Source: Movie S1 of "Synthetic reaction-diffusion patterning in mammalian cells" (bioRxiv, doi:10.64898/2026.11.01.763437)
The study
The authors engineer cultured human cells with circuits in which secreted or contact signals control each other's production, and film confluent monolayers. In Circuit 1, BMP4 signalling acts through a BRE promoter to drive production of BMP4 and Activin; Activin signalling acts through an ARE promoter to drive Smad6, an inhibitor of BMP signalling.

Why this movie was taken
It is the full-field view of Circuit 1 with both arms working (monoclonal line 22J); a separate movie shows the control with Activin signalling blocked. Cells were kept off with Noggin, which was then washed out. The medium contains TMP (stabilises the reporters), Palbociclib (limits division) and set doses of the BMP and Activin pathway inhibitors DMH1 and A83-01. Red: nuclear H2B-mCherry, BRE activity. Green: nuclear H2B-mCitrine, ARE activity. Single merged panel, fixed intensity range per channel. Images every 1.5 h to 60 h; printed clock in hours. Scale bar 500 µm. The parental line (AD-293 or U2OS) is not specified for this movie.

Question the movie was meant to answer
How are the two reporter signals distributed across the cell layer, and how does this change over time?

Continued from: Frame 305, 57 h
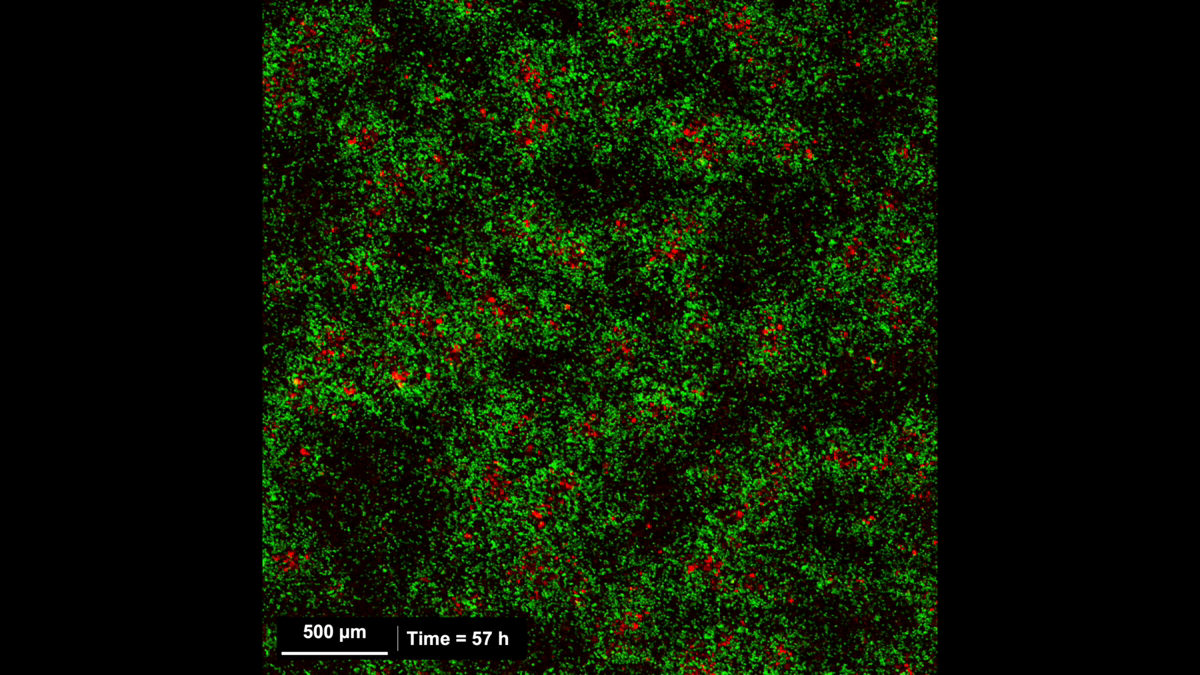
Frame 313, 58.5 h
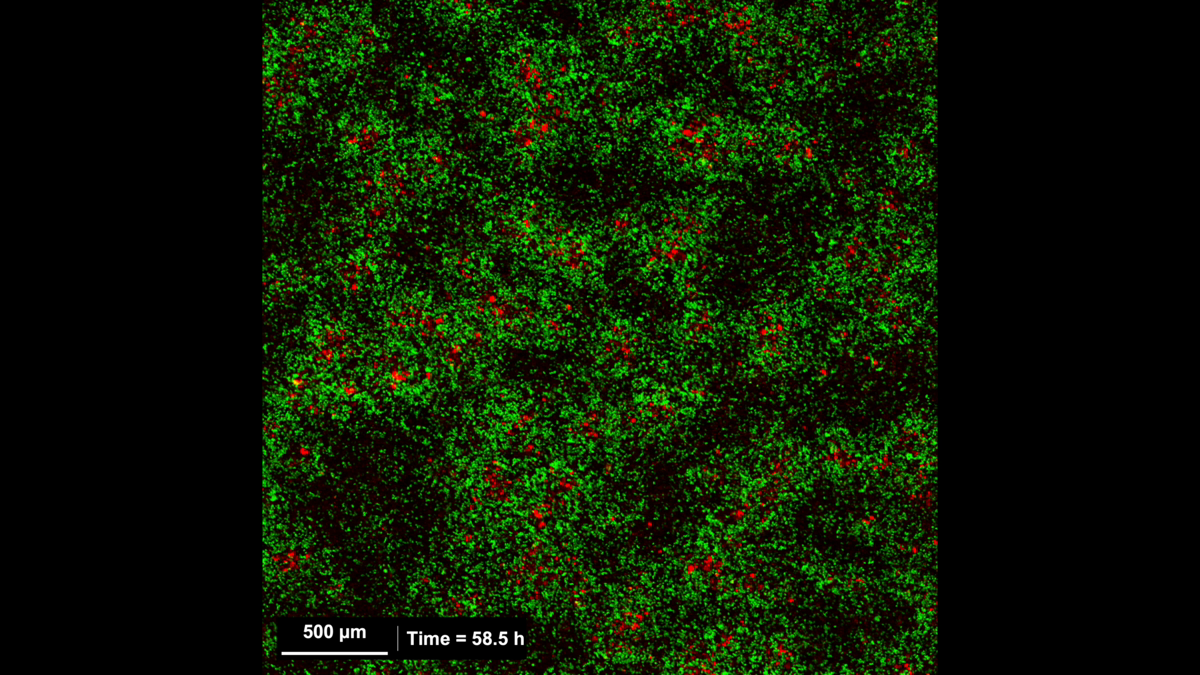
The circuit keeps its layout through one more step while both reporters rise, ARE by about 7% and BRE by about 5%. The gaps again gain more than the patches, so ARE contrast across the layer keeps falling. Nine tenths of the newly bright BRE nuclei lie within 50 µm of existing ones. A focus or brightness change could contribute to a rise this broad in 1.5 h, but its direction matches the preceding intervals.

The clearest single-cell changes are in a few spots carrying both reporters. In the brightest core of the left-hand band, the double-positive part largely loses its ARE signal while the BRE nuclei beside it remain, and a small double-positive spot near the centre of the layer also dims. Such loss within 1.5 h is too fast for stabilised H2B-mCitrine to report Activin signalling switching off. More likely, overlapping nuclei moved apart, or loosely attached or dying cells shifted or left.

The lower-central lone BRE nucleus remains bright and alone, while the second upper-left group matches the core above it.

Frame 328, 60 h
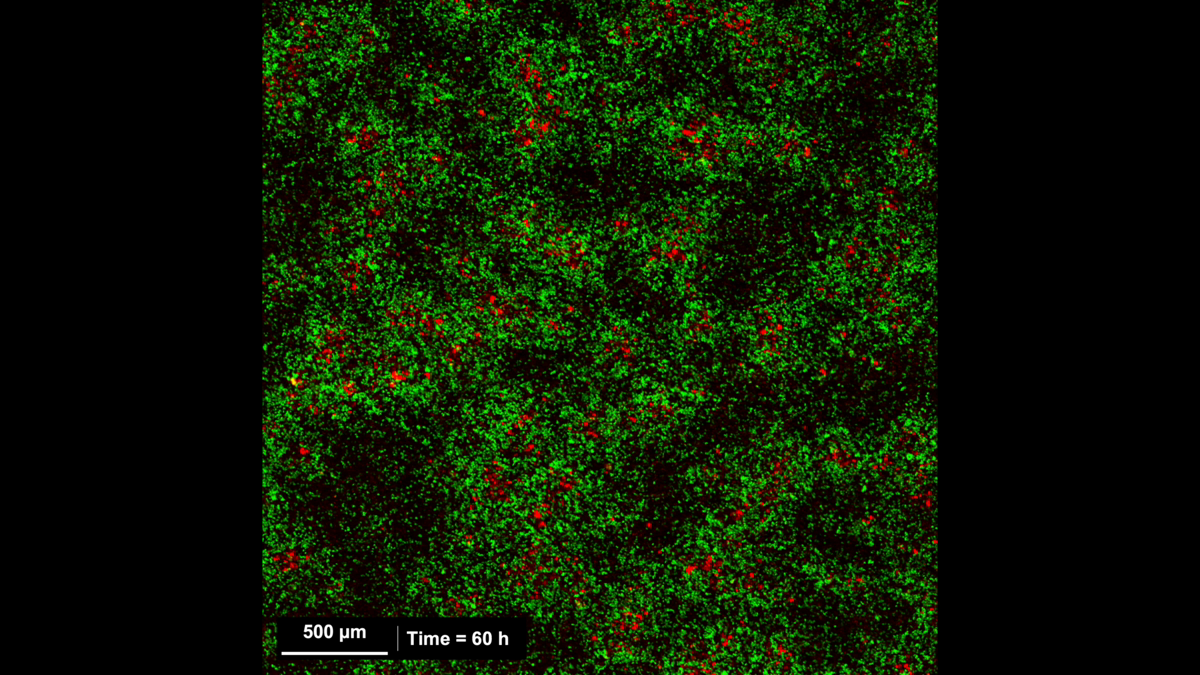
The circuit ends with little change in its last step: total BRE and ARE shift by about 1%, and the cores, bands and largest gaps keep their places. A double-positive spot at the left edge looks more strongly ARE-positive, which movement or overlap of nuclei explains better than a switch in signalling within 1.5 h.

Over 60 h, scattered activity became clustered BMP-active cores inside a much wider Activin response. This was not a final balance: from 37.5 h ARE rose by about 70%, mostly by filling the gaps, and BRE cores kept gaining cells. Core sites were mostly recognisable by about 30 h but only partly at 12-18 h, so early scatter biased the outcome without fixing it.

The Activin-blocked control, at the same intensity range, starts more slowly but then turns on BRE in cells throughout the layer, reaching more than three times the total signal seen here at 60 h. Activin-type receptor signalling is therefore needed to keep BRE sparse and clustered. That fits Activin-induced Smad6 containing BMP4 self-activation, although Smad6 and ligand range are not measured.

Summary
BMP4 activates BRE, driving more BMP4 plus Activin. Activin activates ARE, producing Smad6, which restrains BMP signalling. BMP feedback therefore tends to reinforce itself locally, while secreted Activin can carry inhibition to neighbours.

At 6 h, after Noggin removal, reporter cells were few and scattered. Between 7.5 and 15 h ARE reporting switched on in thousands of cells, while bright BRE nuclei roughly tripled, from about 120 to 350, mostly at scattered sites. From about 18 to 28.5 h ARE patches sharpened as the stretches between them thinned, and new BRE nuclei appeared increasingly beside existing ones, building compact groups. From about 33 h ARE rose across nearly the whole layer and patches joined into irregular bands.

Sites then mostly persisted to 60 h, but the levels did not settle. ARE rose by about 70% from 37.5 to 60 h, mainly in the gaps while dense patches levelled off after about 45 h, and BRE cores kept gaining cells. The gaps had lost signal earlier, so their later rise probably reflects more Activin reaching them, not reporter accumulation alone.

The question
The movie answers the distribution question clearly. At 6 h both reporters are sparse. By 21 h ARE-active cells form uneven patches with scattered BRE nuclei. At 37.5 and 48 h compact BRE groups sit within much wider ARE-active areas. At 60 h BRE remains clustered, with the strongest cores irregularly spaced and mostly 130-270 µm from their nearest neighbour, while ARE extends into the gaps. ARE contrast peaked near 27-30 h, when the densest parts of the layer carried about nine times the signal of the sparsest; by 60 h this was about 3.5 times.

The Activin-blocked control separates part of the mechanism. Its BRE is lower than here until about 24-27 h, then appears in cells throughout the layer and exceeds three times the signal seen here at 60 h. Sparse BRE early on is therefore not evidence of inhibition, but later clustering requires Activin-type receptor signalling; short BMP4 range alone does not explain it, nor does DMH1 if its dose was the same in both cultures. This fits local activation with longer-range inhibition. Smad6 itself is not seen. Direct receptor competition by Activin is a less likely route, since in myeloma cells Activin A blocked BMP-6 and BMP-9 but not BMP-4 [PMC4467681].

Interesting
1. BRE-bright and ARE-bright nuclei come to avoid each other. At 12 h BRE-bright nuclei carry no less ARE signal than their surroundings; from 37.5 h they carry only about two thirds as much, even inside cores. Producers may respond weakly to Activin, or ARE-active cells may suppress BRE through Smad6. Confidence is moderate, since the merged, compressed display can distort overlap. Separate channels, a constitutive nuclear marker and single-cell phospho-Smad1/5 and phospho-Smad2 staining would test this.

2. Groups persist better than lone BRE cells, and some sites lose out. From 42 to 60 h, 83% of BRE nuclei with three or more close neighbours kept at least half their signal, against 58% of lone ones. About a quarter of the BRE sites present at 24 h had lost over 30% of their signal by 60 h, while others grew, as competition between overlapping inhibitory zones would produce. The lower-left group, first seen near 30 h, gained an ARE surround by 37.5-43.5 h. Confidence is moderate, because cell loss and focus also dim single nuclei. Seeding defined numbers of producers among receivers would test a minimum group size.

3. Early activity biases the final pattern without fixing it. Of the 60 strongest final cores, 40% lay where BRE was already high at 12 h and 70% at 31.5 h (chance 25%); a core in the upper left grew up after 45 h. A synthetic Nodal-Lefty pattern likewise depended on its starting state [PMC6303393]. Confidence is good for the statistics, low for the cause. Tracking all nuclei from Noggin removal, or placing producers at chosen sites, would show what decides a site.

